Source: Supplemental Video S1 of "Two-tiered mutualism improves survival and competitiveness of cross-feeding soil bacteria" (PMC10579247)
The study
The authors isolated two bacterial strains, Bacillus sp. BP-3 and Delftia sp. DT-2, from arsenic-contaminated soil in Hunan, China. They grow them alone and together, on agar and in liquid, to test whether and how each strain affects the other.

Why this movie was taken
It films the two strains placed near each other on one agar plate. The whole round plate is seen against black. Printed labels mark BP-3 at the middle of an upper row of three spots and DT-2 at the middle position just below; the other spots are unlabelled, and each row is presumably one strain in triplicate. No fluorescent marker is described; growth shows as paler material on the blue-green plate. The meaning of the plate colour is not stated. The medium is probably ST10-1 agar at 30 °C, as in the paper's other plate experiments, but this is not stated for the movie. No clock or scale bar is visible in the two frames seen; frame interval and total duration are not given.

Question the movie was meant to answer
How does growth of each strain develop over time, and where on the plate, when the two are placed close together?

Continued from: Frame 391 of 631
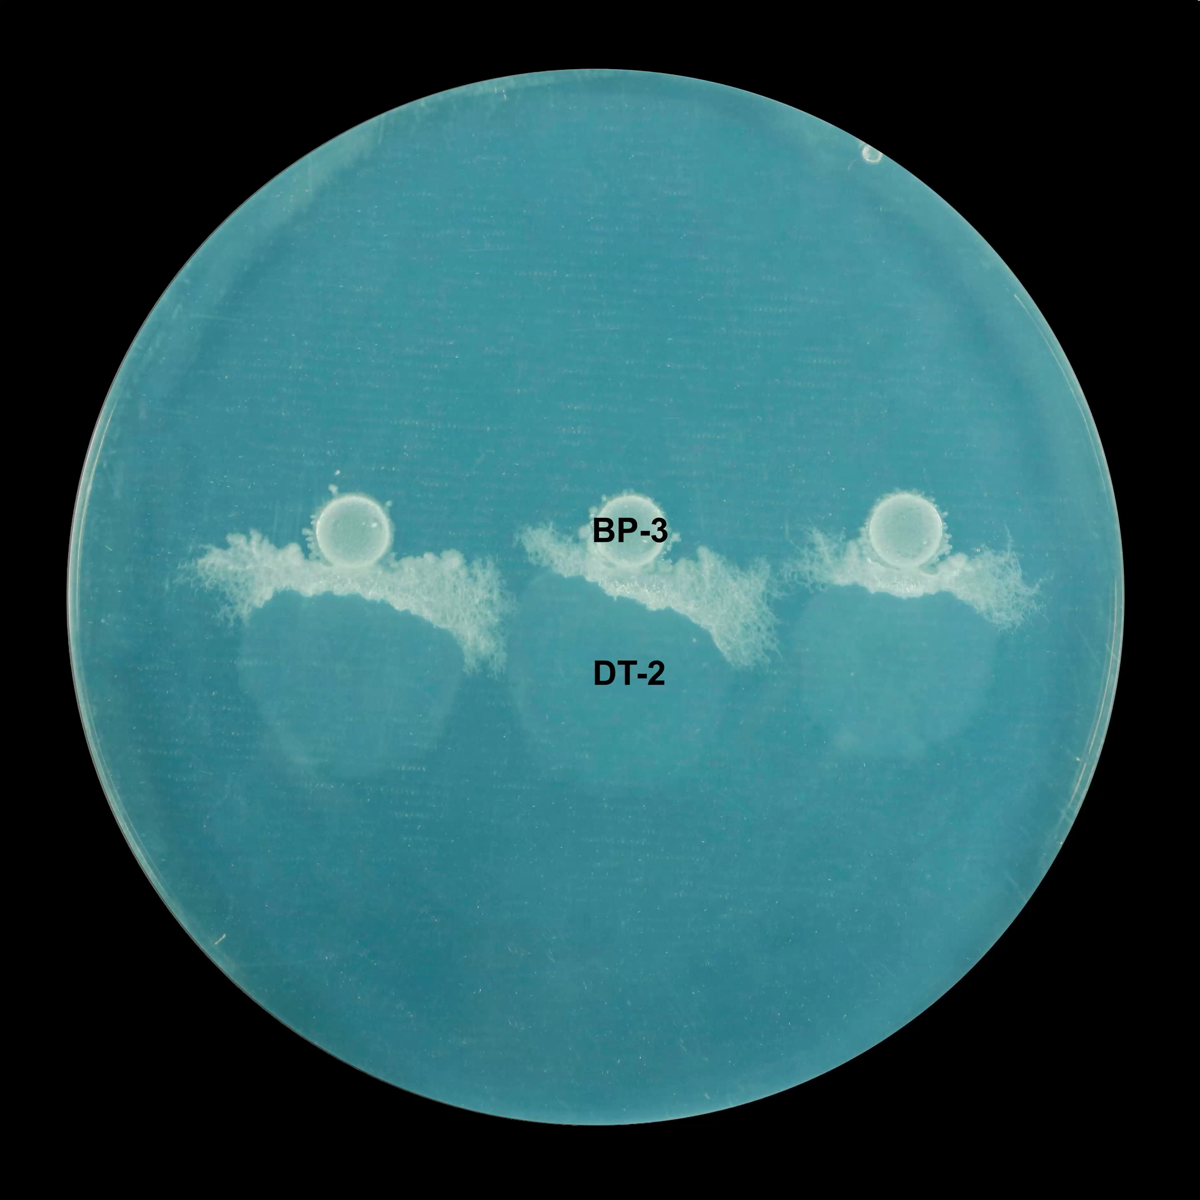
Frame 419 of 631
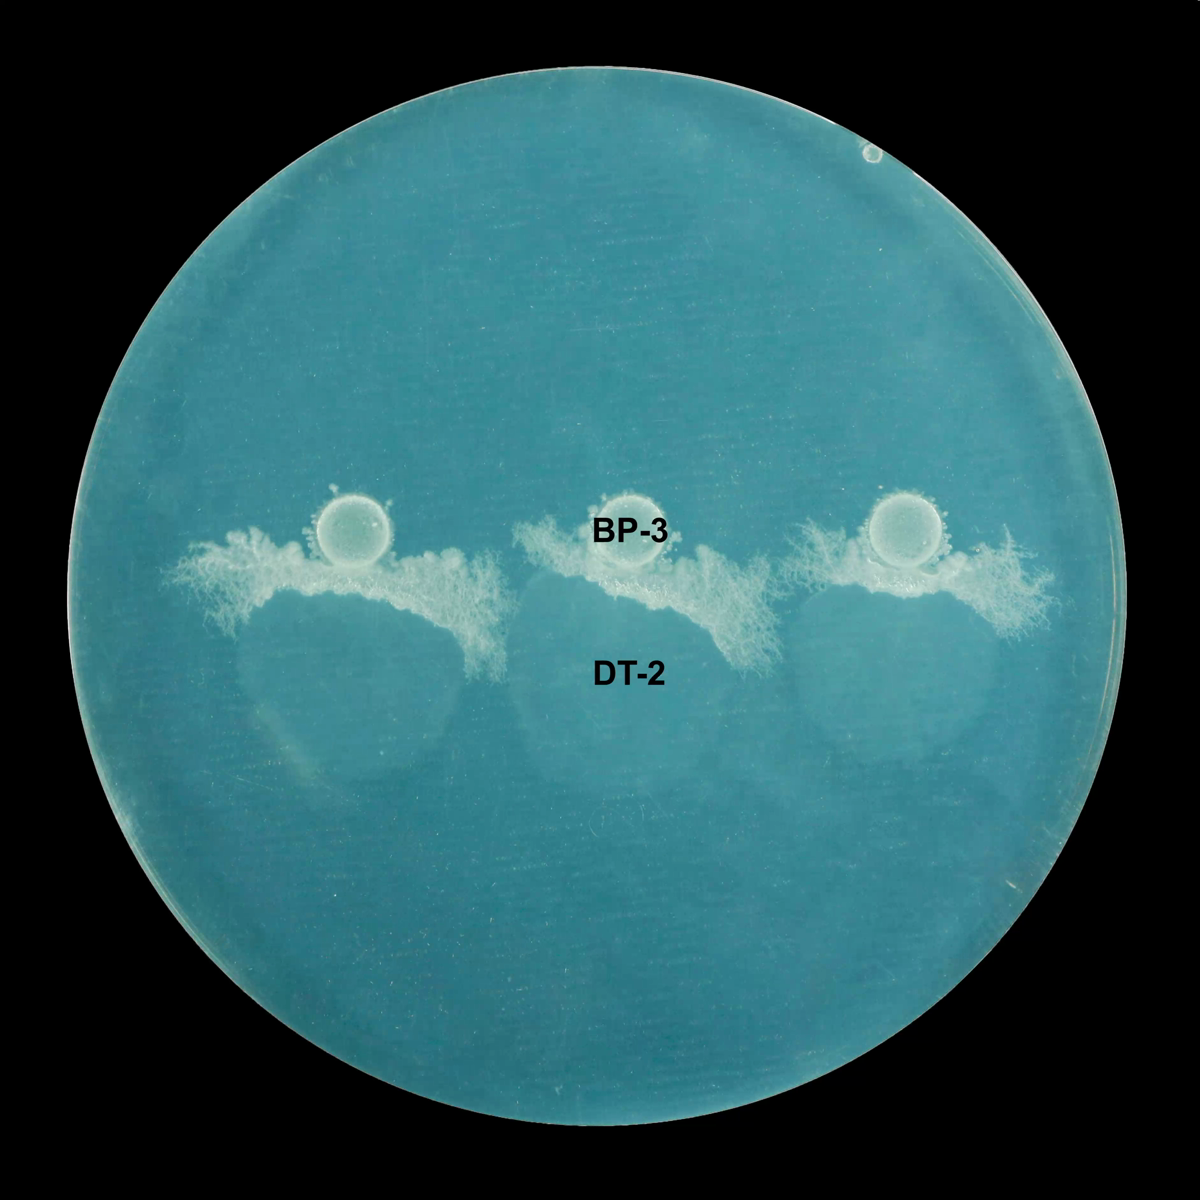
BP-3 now advances mainly into open agar at the two outer ends of the row. Fine tips at the left colony's outer end and the right colony's outer end creep toward the plate rim, with the right colony also sending a thin branch up and away from DT-2. Ends facing another BP-3 colony, including the right colony's inner end, gain much less. The last notes gave crowding by kin little weight because that end was still extending, but it now looks more important: neighbouring bands probably share depleted agar or accumulated waste, although a self-made inhibitor would look the same.

The outer plumes also grow denser behind their lengthening tips, as expected if migration at the front and division behind it go on together.

BP-3's cores, far-side fringes and compact borders with DT-2 barely change. DT-2 shows no measurable widening and no clearing. Its expansion may be slowing, but its faint margin leaves that uncertain.

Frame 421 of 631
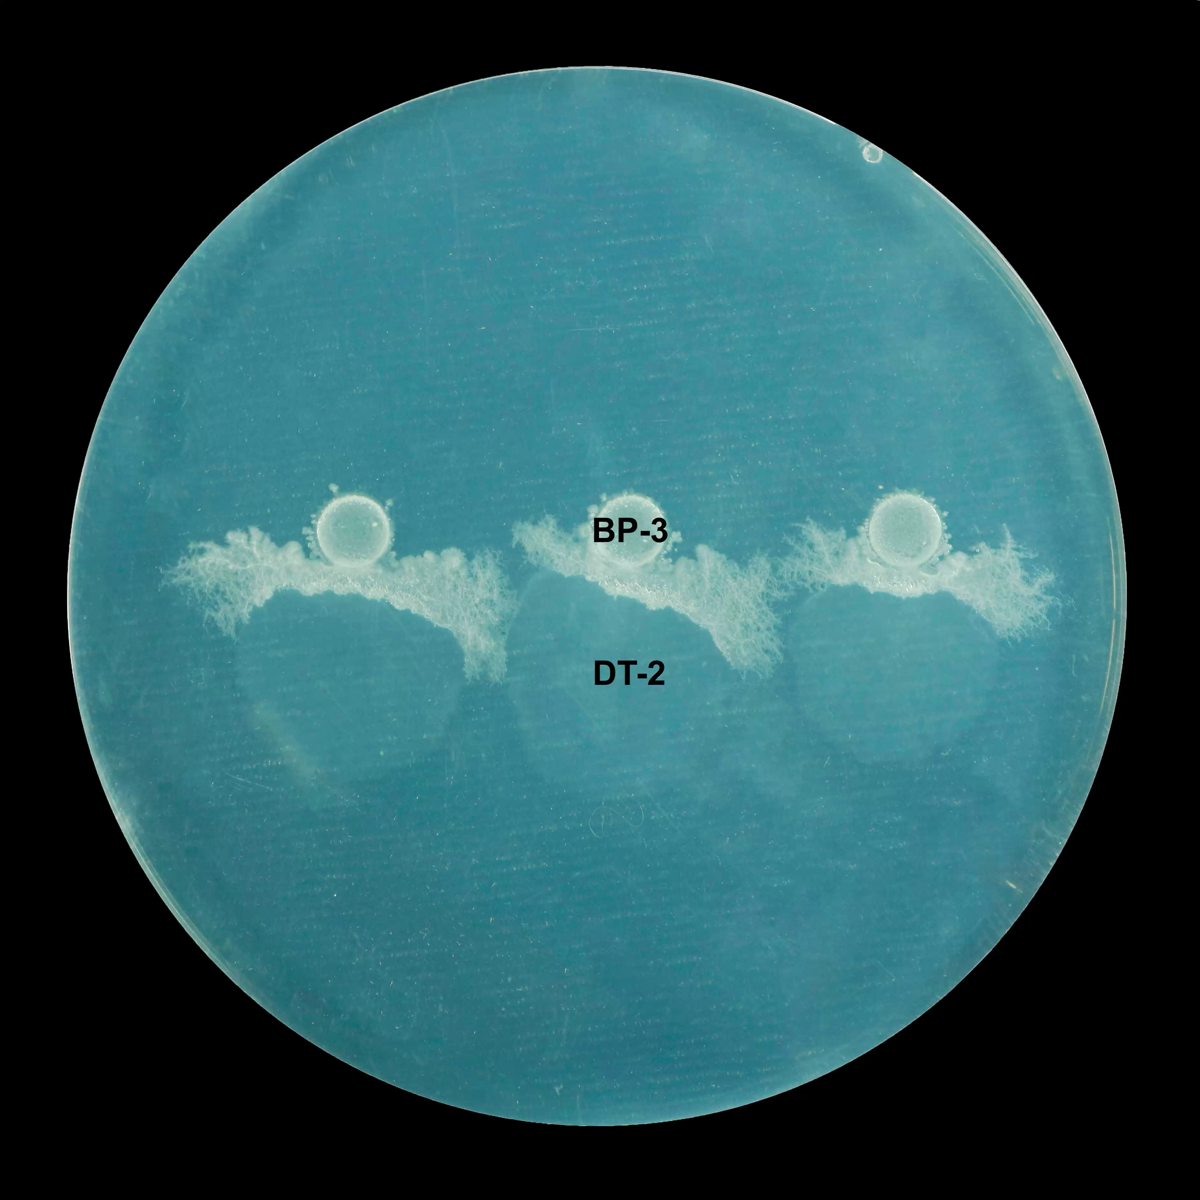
Neither strain measurably advances over these two frames. BP-3's cores, compact borders and branching tips keep their positions, including the outer ends that had been creeping toward the plate rim. The step is too short to tell a pause from continued slow spread. DT-2's right-hand film looks slightly better outlined, but the lighting shifts across the whole plate, so this is not evidence of growth.

The standing shapes suggest that the restraint works in both directions. DT-2's films follow the scalloped BP-3 bands closely where the two meet, yet round out where BP-3 is absent, most clearly at the middle film's shoulder beside the left colony's inner end. Each population probably limits the other's entry by occupying space and using local nutrients, although short-range inhibitors would leave a similar border. DT-2 still shows no visible clearing there, so nothing points to killing.

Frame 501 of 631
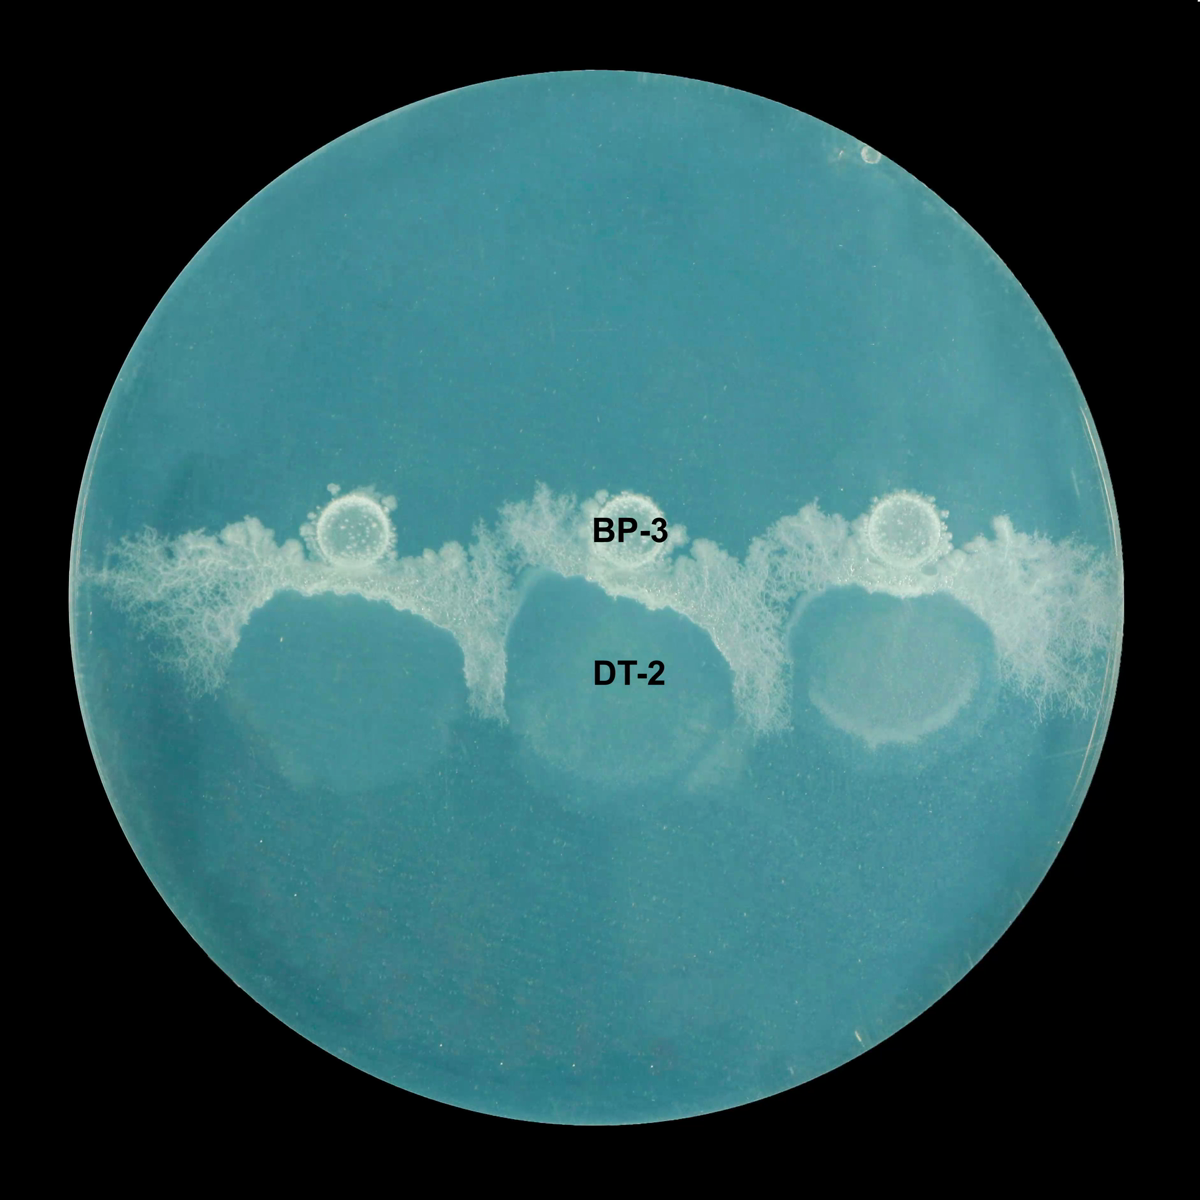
BP-3 keeps advancing and carries its outer fronts almost to the plate rim. The right colony's outer fringe becomes a broad, dense fan, while the left colony sends sparser branches outward. Tips also grow down beside DT-2, extending the collar around each partner. Kin-facing ends gain less but fill and largely close the gaps between bands, so crowding by kin slows BP-3 without keeping neighbouring bands apart. The central borders remain nearly fixed.

The BP-3 cores become speckled with a rougher rim, perhaps from matrix-rich clumps, sporulation or local lysis, which this view cannot distinguish.

DT-2 changes most in the right film: a paler inner disc emerges gradually, densest along its far edge and separated from BP-3 by a thinner zone. Its cells are probably thickening where nutrients remain or BP-3's influence is weaker, though drying or lysis could also alter opacity. The middle film hints at this, the left barely does. DT-2's outer limits hardly widen, and its central border does not visibly retreat.

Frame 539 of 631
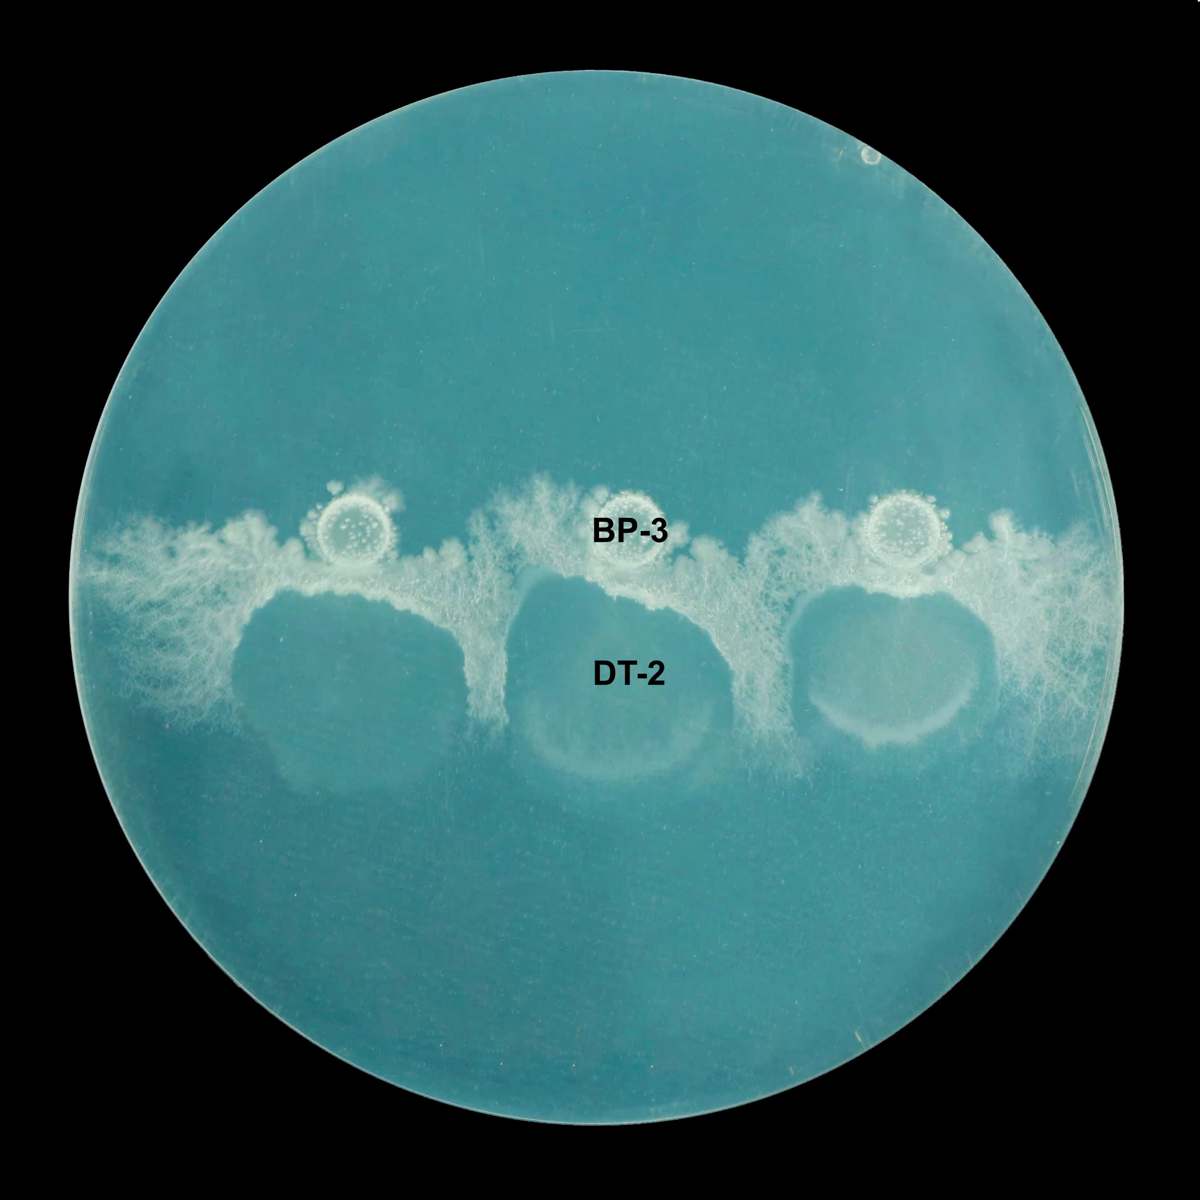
BP-3 fills its last open ground at the left edge and keeps moving down DT-2's flanks. The left colony's sparse outer branches give way to a broad fan that reaches the plate rim, catching up with the right colony, so the earlier difference was probably one of timing. Fine tips also lengthen beside the middle and right DT-2 films, while the central borders stay fixed. These gains arrive as a fade toward the next photograph, so their rate cannot be read.

On the far side of the left BP-3 core, away from DT-2, a faint wisp enlarges into a small feathery tuft. Far-side cells can therefore migrate, perhaps because a stimulating product has spread this far or because local starvation triggers movement; one tuft cannot decide. The speckles within the cores sharpen slightly.

DT-2's middle film now develops the paler zone seen earlier in the right one, brightest along its far edge, where the right film's crescent also strengthens. Repetition in a second film makes real thickening away from BP-3 more likely, though the left film still lacks it. DT-2 barely widens.

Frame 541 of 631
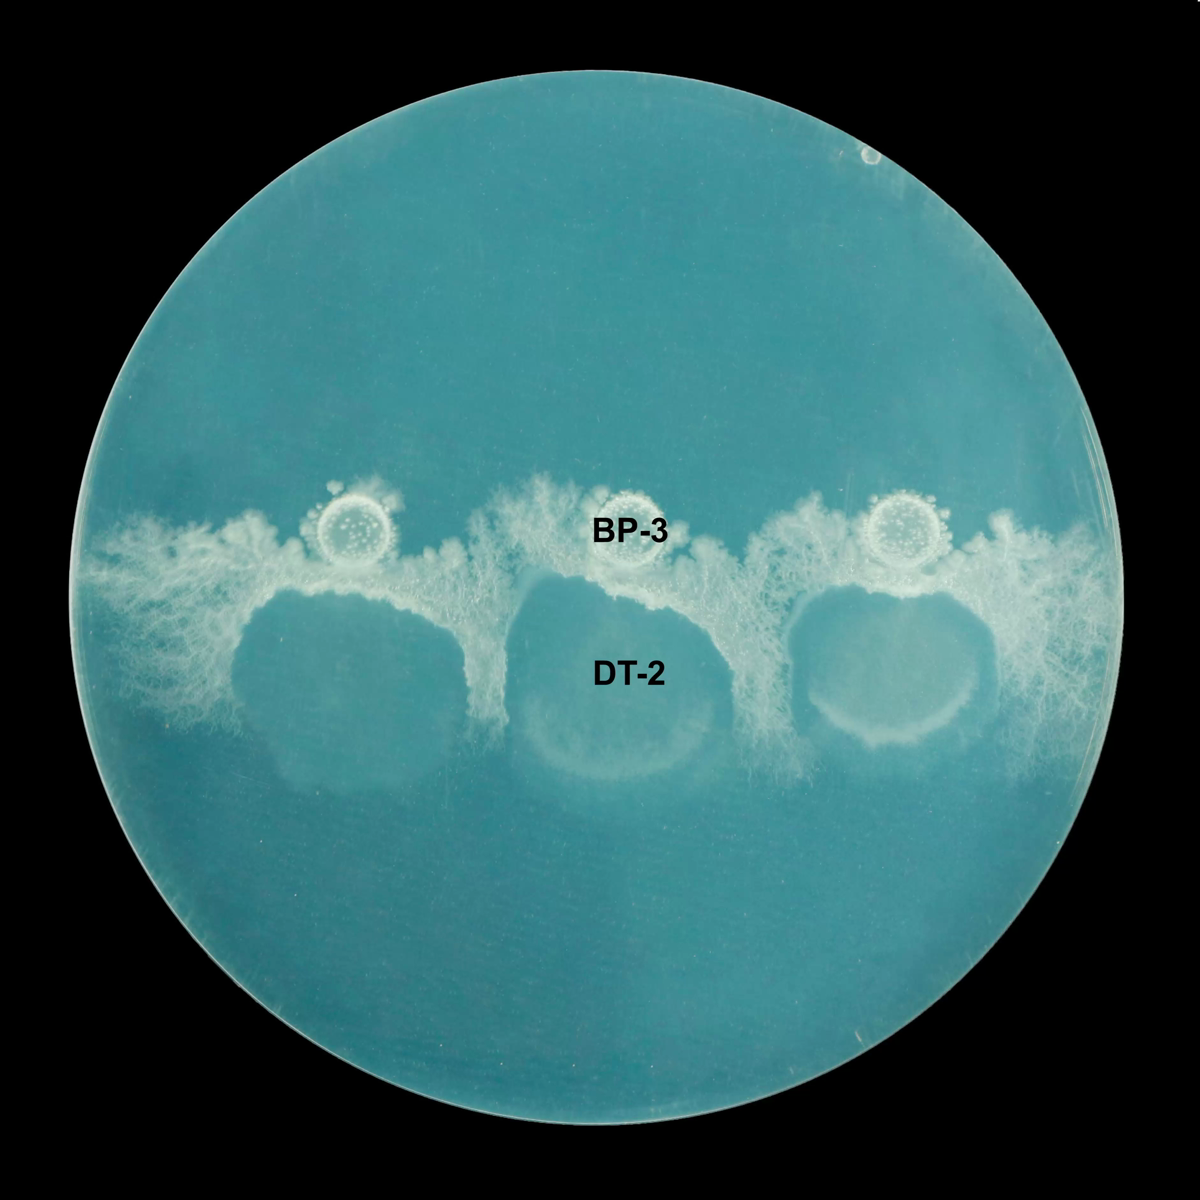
Neither strain measurably advances over these two frames: BP-3's fans, flank tips and left far-side tuft hold their positions, and so do DT-2's margins and paler inner zones. The step is too short to show whether migration has paused, and the slight brightness shift across the plate is not growth.

The standing pattern does limit one explanation. BP-3 has the plate's largest stretch of fresh agar behind its cores, yet it remains almost bare there, with mostly small rounded lobes around the cores, while the bands beside DT-2 reach the rim. Access to fresh agar alone therefore cannot account for where BP-3 spreads; a local influence from DT-2 still fits better. Feathery growth beside the middle core does rise to the core's level and beyond, so cells that started in the bands can apparently carry on outside that zone.

